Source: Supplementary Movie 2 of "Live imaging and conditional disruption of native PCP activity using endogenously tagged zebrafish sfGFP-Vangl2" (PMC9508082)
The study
The authors use CRISPR/Cas9 to tag the zebrafish planar cell polarity (PCP) protein Vangl2 with superfolder GFP at its own gene, then film it in living embryos and degrade it in chosen tissues.

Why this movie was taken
To look at Vangl2 and the actin cytoskeleton together in single neuroepithelial cells of the developing spinal cord. Donor cells carrying sfGFP-Vangl2 (green) and injected with mCherry-LifeAct mRNA (magenta, filamentous actin) were transplanted into unlabelled wild-type hosts, so only donor cells are visible. Two separate confocal time-lapses are side by side: 11-somite stage (left, 20 µm maximum projection) and 12-somite stage (right, 21 µm maximum projection). Dorsal plane, anterior to the left. White arrowheads refer to sfGFP-Vangl2, magenta arrowheads to LifeAct. Each panel has its own clock, running from 0 to about 18 min (left) and 21 min (right). Scale bars 5 µm.

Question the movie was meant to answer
Where are Vangl2 and filamentous actin in these cells over time, and how do their distributions relate to each other and to cell behaviour?

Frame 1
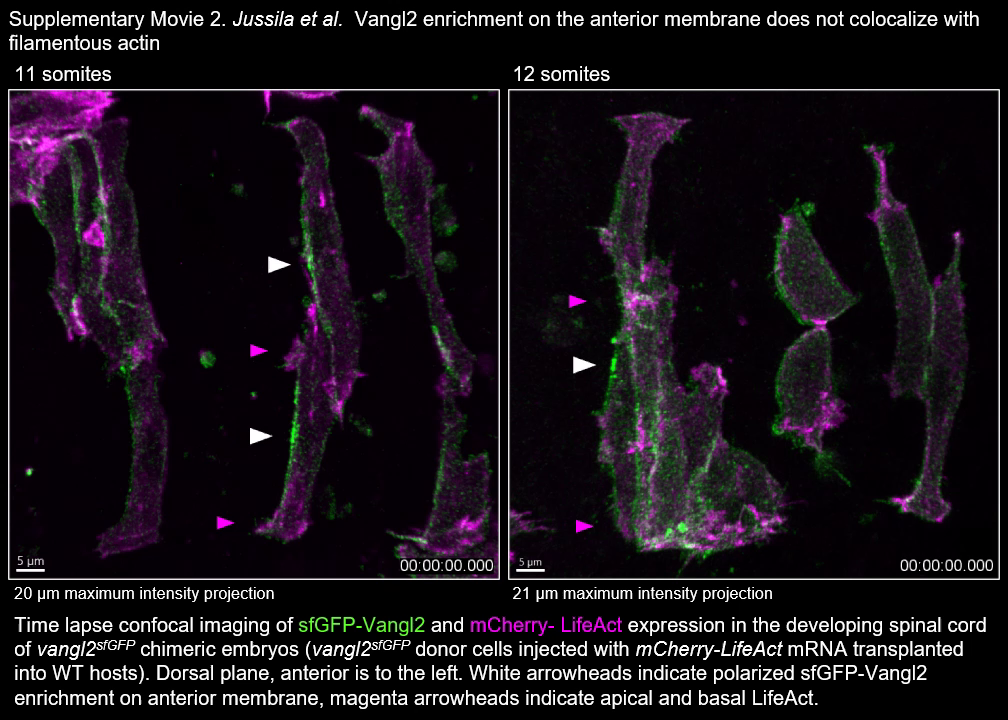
These are neuroepithelial cells of the early spinal cord, elongated mediolaterally between a basal end at the tissue's lateral edge and an apical end at the midline. Besides this apicobasal axis they have an anterior-posterior one, set by PCP. In other zebrafish neuroepithelium, Vangl2 gathers on anterior membranes and Frizzled on posterior ones (PMC4798406), and PCP loss impairs midline convergence and the re-entry of daughter cells after division (PMC2791883). Mosaic donors matter because an unlabelled host neighbour lets Vangl2 be assigned to one cell's own anterior face. The test is whether this Vangl2 sits where filamentous actin concentrates.

Both axes are already established. Vangl2 forms a patchy, bright line along the anterior side of the marked cells, with weaker signal elsewhere on the membrane. LifeAct is strongest at the splayed, spiky basal feet and in ruffled apical ends near the midline, and weaker along the flanks. The two pools thus look largely separate, although they coincide along the basal edge of the 12-somite cluster, where donor cells overlap, and projection can overlay different depths.

In the 12-somite embryo, two rounded cells meet at a narrow, LifeAct-rich bridge near the midline, probably daughters in late cytokinesis on opposite sides. Vangl2 outlines both but is already about 1.5-fold or more brighter on their anterior sides, so anterior bias is present before they have re-elongated. Fine LifeAct foci also line the anterior side of the daughter across the midline, so the two signals are not fully separate there.

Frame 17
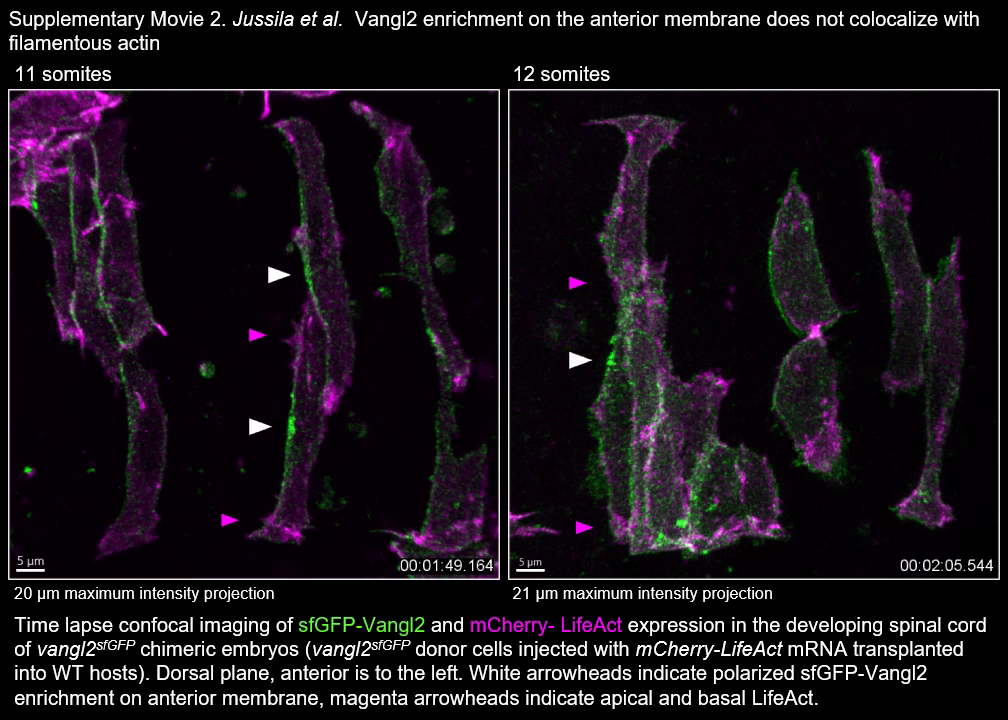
Actin at the cell ends remodels within about a minute, while Vangl2 keeps its anterior bias. In the 11-somite embryo, the marked cell's apical ruffle becomes narrower and more pointed. In the anterior cluster, a compact LifeAct patch gives way to thin spikes. This probably reflects rapid filament assembly and disassembly in exploratory protrusions.

Vangl2 is not frozen either: its patches along the anterior flank break up, brighten and shift, yet the enrichment stays on that side. Local clustering or membrane traffic could do this, but movement through depth could too, and individual patches cannot be followed at this sampling. A persistent side with changing patches suggests that polarity does not require a fixed actin scaffold, though weak cortical actin could still contribute.

In the 12-somite embryo, the rounded pair remains joined at its LifeAct-rich bridge, consistent with late cytokinesis. The cell on one side has lengthened and tapered laterally, with Vangl2 clearest along its anterior edge, possibly as it begins to re-elongate.

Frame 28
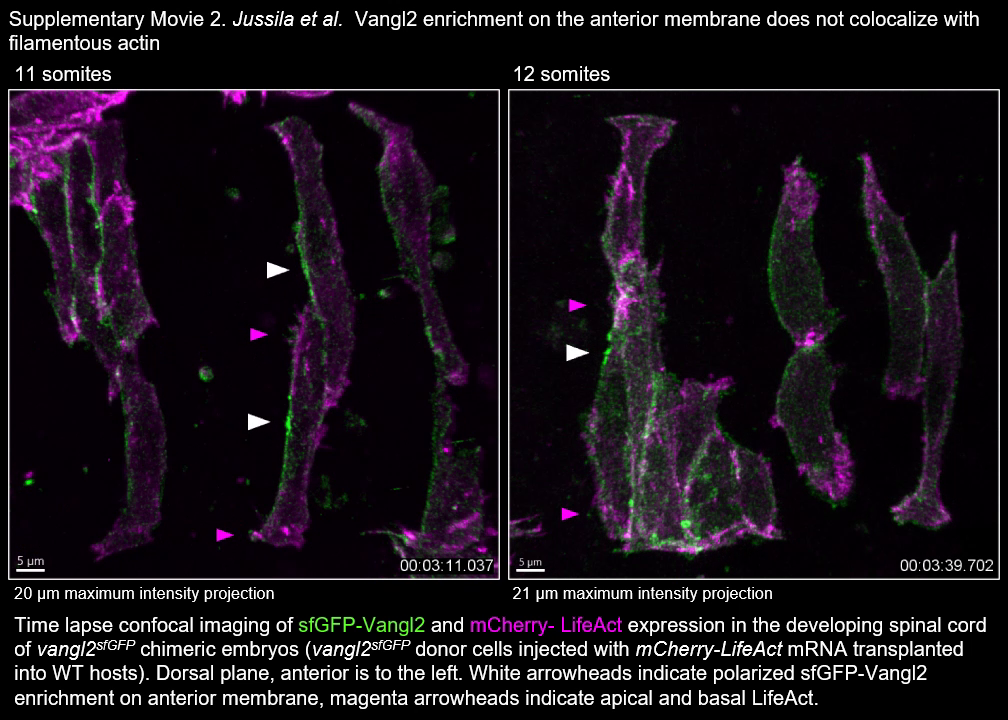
The two probable daughters in the 12-somite embryo are re-elongating away from each other, each building actin at its lateral end while still joined near the midline. In one, LifeAct first appears inside a tapered tip, which then becomes a blunt, actin-rich cap. In the other, LifeAct along the posterior-lateral edge gathers into a rounded lateral end as the cell narrows and lengthens. Actin assembly at these ends probably helps the daughters regain basal contact, though cortical contraction could also produce such caps. The bridge signal is less compact, but separation is not evident. Vangl2 is about twofold brighter on the anterior than the posterior side of both daughters and is not drawn into the new caps. In the second daughter the actin instead lies on the Vangl2-poor posterior side.

In the neighbouring cluster, LifeAct brightens at the apical ends, beside but largely distinct from persistent anterior Vangl2 puncta. The marked 11-somite cell likewise keeps its anterior Vangl2 patches while its apical spikes and basal foot remodel, strengthening the case for separately regulated pools.

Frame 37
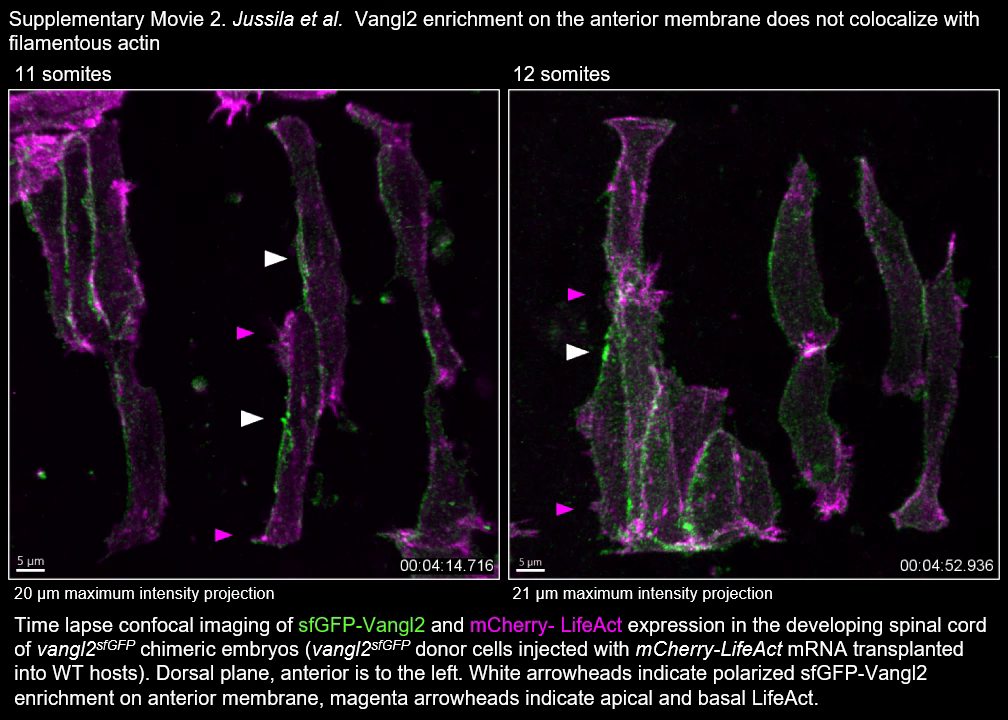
The two probable daughters lose their blunt actin caps as they taper further, so these caps look like short-lived assemblies. In one, the capped lateral end becomes a pointed tip with little LifeAct enrichment; in the other, the rounded end narrows and LifeAct concentrates in spikes at its tip. Cap disassembly as the ends extend, or relaxation of a contractile cortex, could explain this. Their meeting point widens into a short band carrying both LifeAct and Vangl2, so they still appear connected and may now touch over a broader apical contact. Vangl2 is also visible inside them, as puncta in one and a hazy patch in the basal half of the other, possibly a secretory or recycling pool.

Elsewhere, apical ends remain exploratory. The neighbouring cluster's apical actin spreads into a spiky crown, while Vangl2 puncta remain just beside it on the anterior edge. In the anterior 11-somite cluster, a broad ruffled end is replaced by a compact spiky tuft within one imaging interval of about 50 s, suggesting retraction, while nearby Vangl2 lines persist. LifeAct and Vangl2 do overlap near some apical contacts there, but touching donor cells and projection prevent assigning both signals to one membrane.

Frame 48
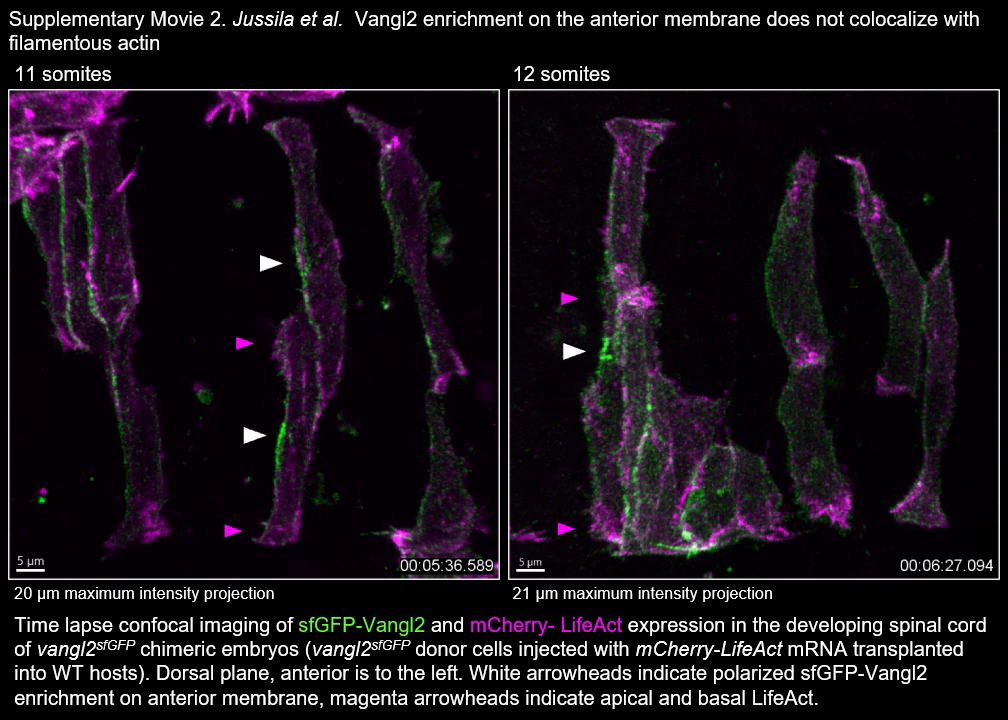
The probable daughters in the 12-somite embryo are remodelling both ends. The bright LifeAct band at their junction first shrinks to a compact spot, then spreads into a ruffled patch, while one daughter's narrow lateral tip broadens into a spiky foot. Loss of a late cytokinetic bridge and assembly of apical contacts could explain the midline change, but abscission cannot be resolved. Vangl2 continues to line the anterior side of the daughter on the opposite side, but its excess over the posterior side has fallen from about twofold to about 1.5-fold, so this bias is weakening rather than fixed.

In the neighbouring cluster, the apical crown draws into separate tufts, then a compact band, yet anterior Vangl2 puncta persist. A basally placed cell there becomes more dome-shaped, perhaps shortening or rounding. In the marked 11-somite cell, the pointed apical end broadens while its looped Vangl2 patch becomes a more continuous anterior line, so clusters reorganise without losing their side.

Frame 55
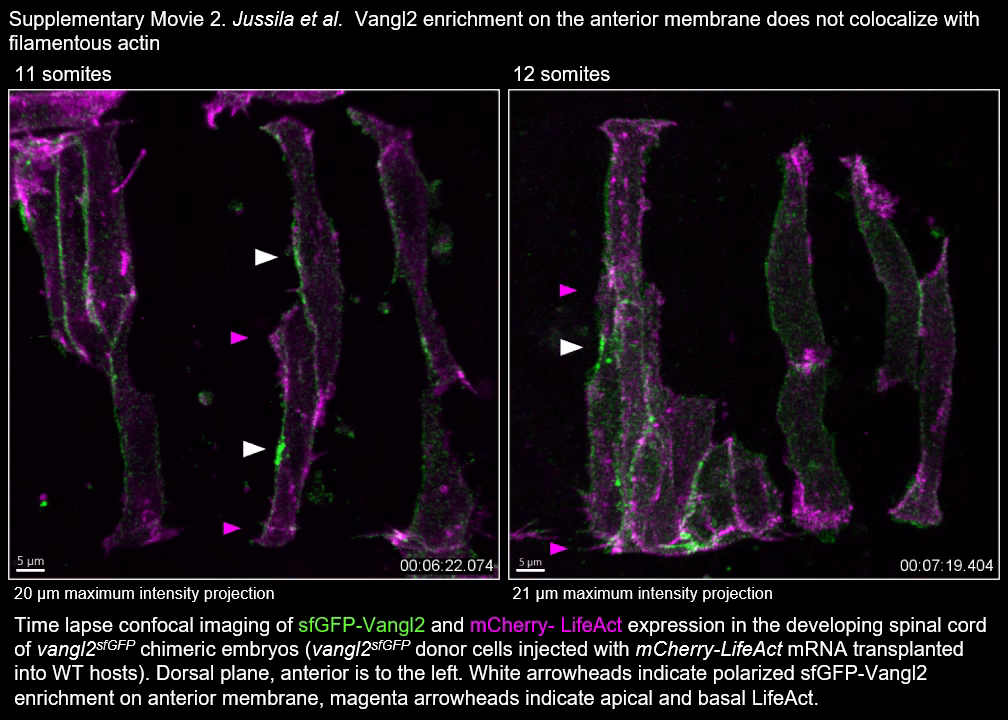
Actin assemblies at the cell ends disperse and reform, while Vangl2 changes its texture but not its side. In the neighbouring 12-somite cluster, the compact apical LifeAct band largely disappears, leaving scattered patches. The anterior Vangl2 puncta just basal to it join into a more continuous line with a few foci. Vangl2 enrichment therefore outlasts the nearby actin concentration, although weak cortical actin remains possible.

The probable daughters again build lateral caps: one spiky foot becomes a blunt end with a LifeAct-rich rim, and the opposite tip gains a small tuft. A cell posterior to them replaces a thin lateral projection with a dense actin tuft. Alternating extension and retraction, or cortical contraction, could produce these switches. LifeAct persists where the daughters meet, so separation remains unresolved.

In the marked 11-somite cell, the broad apical ruffle becomes angular. LifeAct brightens on its posterior side, where the apical end of the cell across the midline rests against it, so this actin may belong to either cell. The anterior Vangl2 persists on the opposite side.

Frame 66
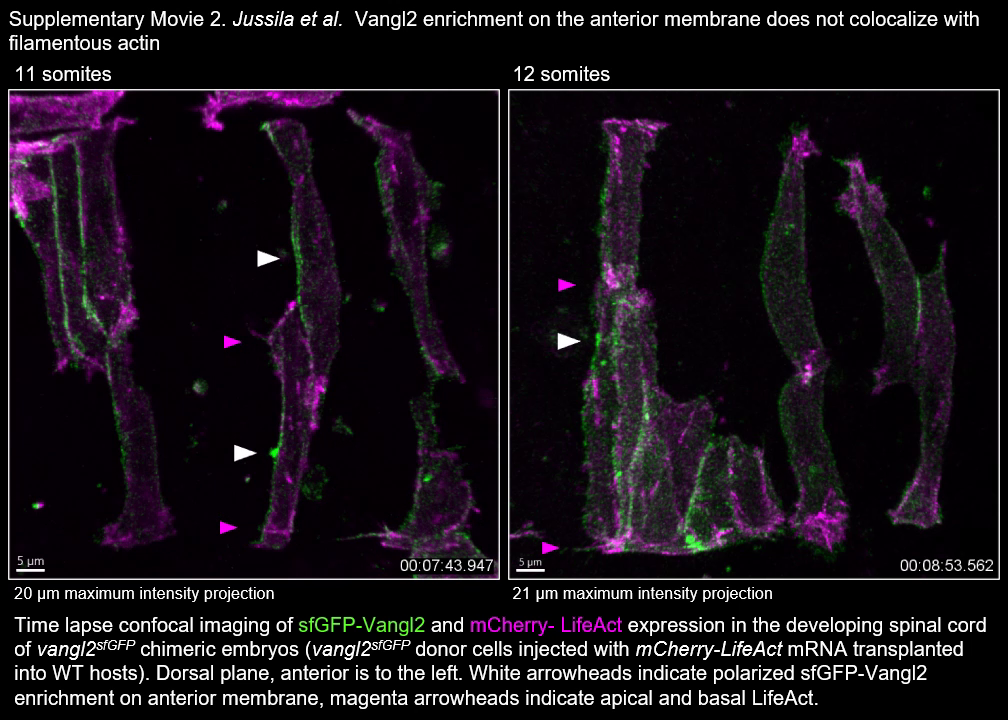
Actin rebuilds at the cell ends while Vangl2 condenses and spreads within the same anterior domain. In the marked 11-somite cell, the angular apical ruffle first becomes a compact spiky edge, then a pointed end with a thin anterior spike and a LifeAct-rich tip. Its elongated basal-half Vangl2 patch gathers into one bright punctum, while the anterior line of the cell across the midline fragments and then becomes more continuous. Clustering or membrane traffic could do this, though movement through depth remains possible. On the marked cell's posterior side, LifeAct thins and then spreads into a ruffle capping the apical end of the cell across the midline, so it probably belongs largely to that cell's exploratory end.

In the 12-somite cluster, LifeAct reassembles at the apical ends as the nearby anterior Vangl2 line becomes more punctate. Actin can therefore return without drawing in the Vangl2 domain.

One probable daughter's rimmed lateral cap becomes a dense, spiky foot, perhaps renewing basal exploration. LifeAct at the daughters' meeting point narrows, but separation remains unresolved. The cell posterior to them loosens its dense tuft into a broader, ruffled end.

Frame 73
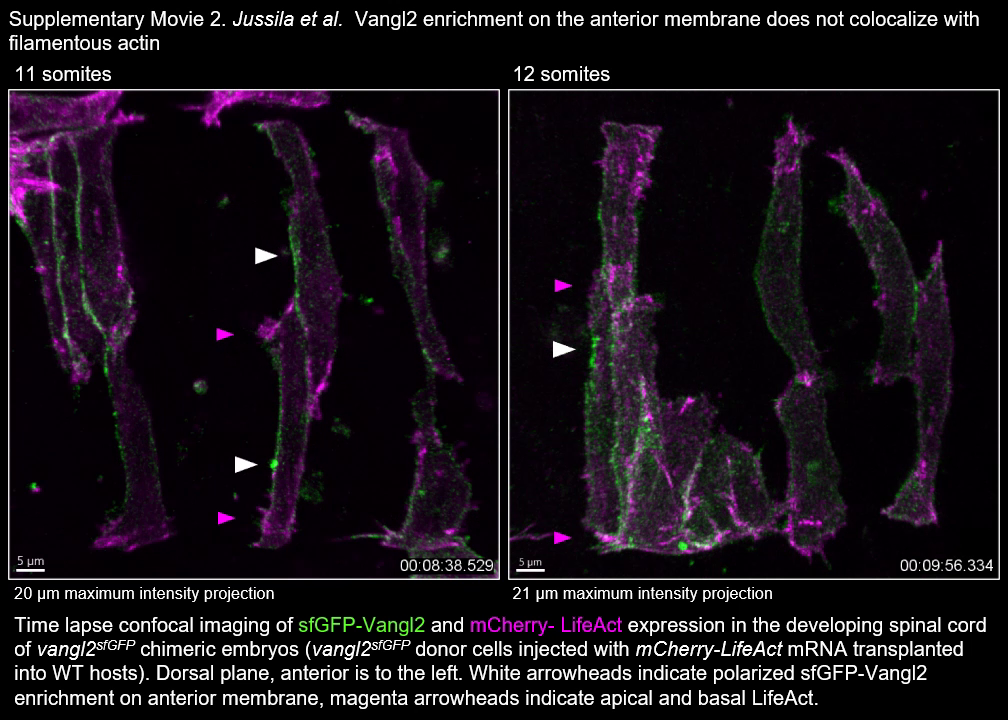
Actin at the cell ends changes form again, while Vangl2 keeps its anterior side. The marked 11-somite cell replaces its thin apical spike with a compact LifeAct-rich tuft, probably a retracted or folded protrusion, and its basal foot gains short spikes. Its bright Vangl2 punctum persists but lies about 2 µm closer to the basal end. If it is the same cluster, it moves within the anterior membrane or just beneath it, without entering the actin-rich foot. The LifeAct ruffle beside it thins into a streak along the tapering apical end of the cell across the midline.

One probable 12-somite daughter turns its spiky foot into a blunt, LifeAct-rimmed end. This lateral end has advanced roughly 15 µm since the start, and the meeting point with its sister has followed by about 10 µm, so much of the advance is displacement of the whole cell rather than lengthening. Its apical end broadens into shoulders as junctional LifeAct shrinks to a small spot, perhaps a building apical surface; separation remains unresolved.

In the neighbouring cluster, anterior Vangl2 puncta again form a longer beaded line. The dome-shaped basal cell becomes more angular as its strong anterior Vangl2 line weakens and breaks up, so enrichment can vary when cells reshape, although a change in depth or membrane angle could contribute.

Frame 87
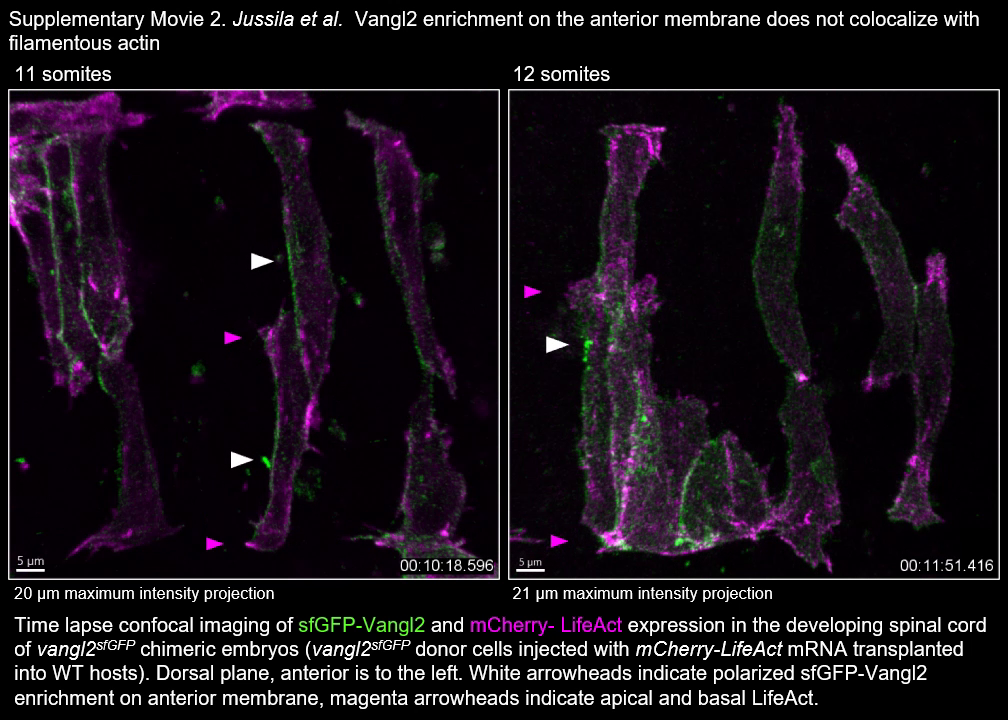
Vangl2 enrichment recovers or condenses on the anterior side while actin-rich ends go through another round of extension and retraction. In the 12-somite cluster, the dome-shaped basal cell rounds up again and its curved anterior Vangl2 line returns, so the earlier weakening was temporary. The beaded line nearby condenses into a few bright puncta as LifeAct spreads into apical ruffles just above them.

In the marked 11-somite cell, the apical tuft first widens into a ruffle, then narrows to a flattened point. Its Vangl2 punctum stretches into a short bar that projects outward from the anterior edge, perhaps on a small protrusion or membrane fold. No matching LifeAct concentration appears there, although LifeAct strengthens on the posterior side, just basal to where the cell across the midline ends, so its owner is uncertain. The anterior cluster extends a spiky apical fan with one long spike, then withdraws it.

One probable daughter tapers to a pointed lateral tip; the other replaces its blunt basal rim with a spiky foot. The latter's apical shoulders narrow again, weakening the idea of a stable new apical surface. A bright LifeAct spot still joins them.

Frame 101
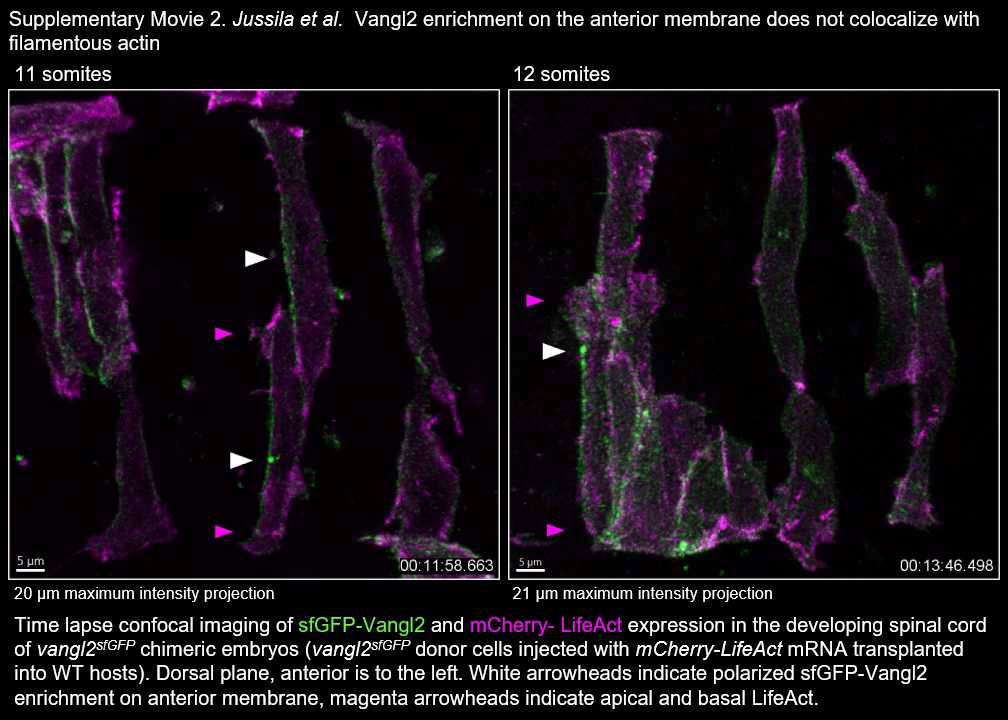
The cells dismantle several dense actin assemblies while Vangl2 condenses without leaving the anterior side. In the marked 11-somite cell, the protruding Vangl2 bar shortens into a punctum flush with the anterior edge, which fits a small protrusion or membrane fold drawing back. A fainter Vangl2 spot then appears about 1 µm inside it, so a small carrier leaving the surface is possible. LifeAct fades on the posterior side as the apical end opens into long spikes, probably renewed exploration rather than simple actin loss. A LifeAct-rich protrusion also forms on the anterior flank, apical to the punctum, and thins to a spike, so the Vangl2-lined face can itself protrude.

In the 12-somite cluster, the bright basal LifeAct focus disperses, yet the anterior Vangl2 puncta become a line with one strong apical focus. The dome-shaped cell turns angular again as its Vangl2 line weakens. LifeAct now overlaps that line, so separation is not absolute, although touching donors and projection could contribute.

One probable daughter broadens its pointed lateral tip, while the other narrows its spread basal foot. Their joining LifeAct spot persists through both changes. Posterior to them, two cells lose dense end tufts, showing that these are transient too.

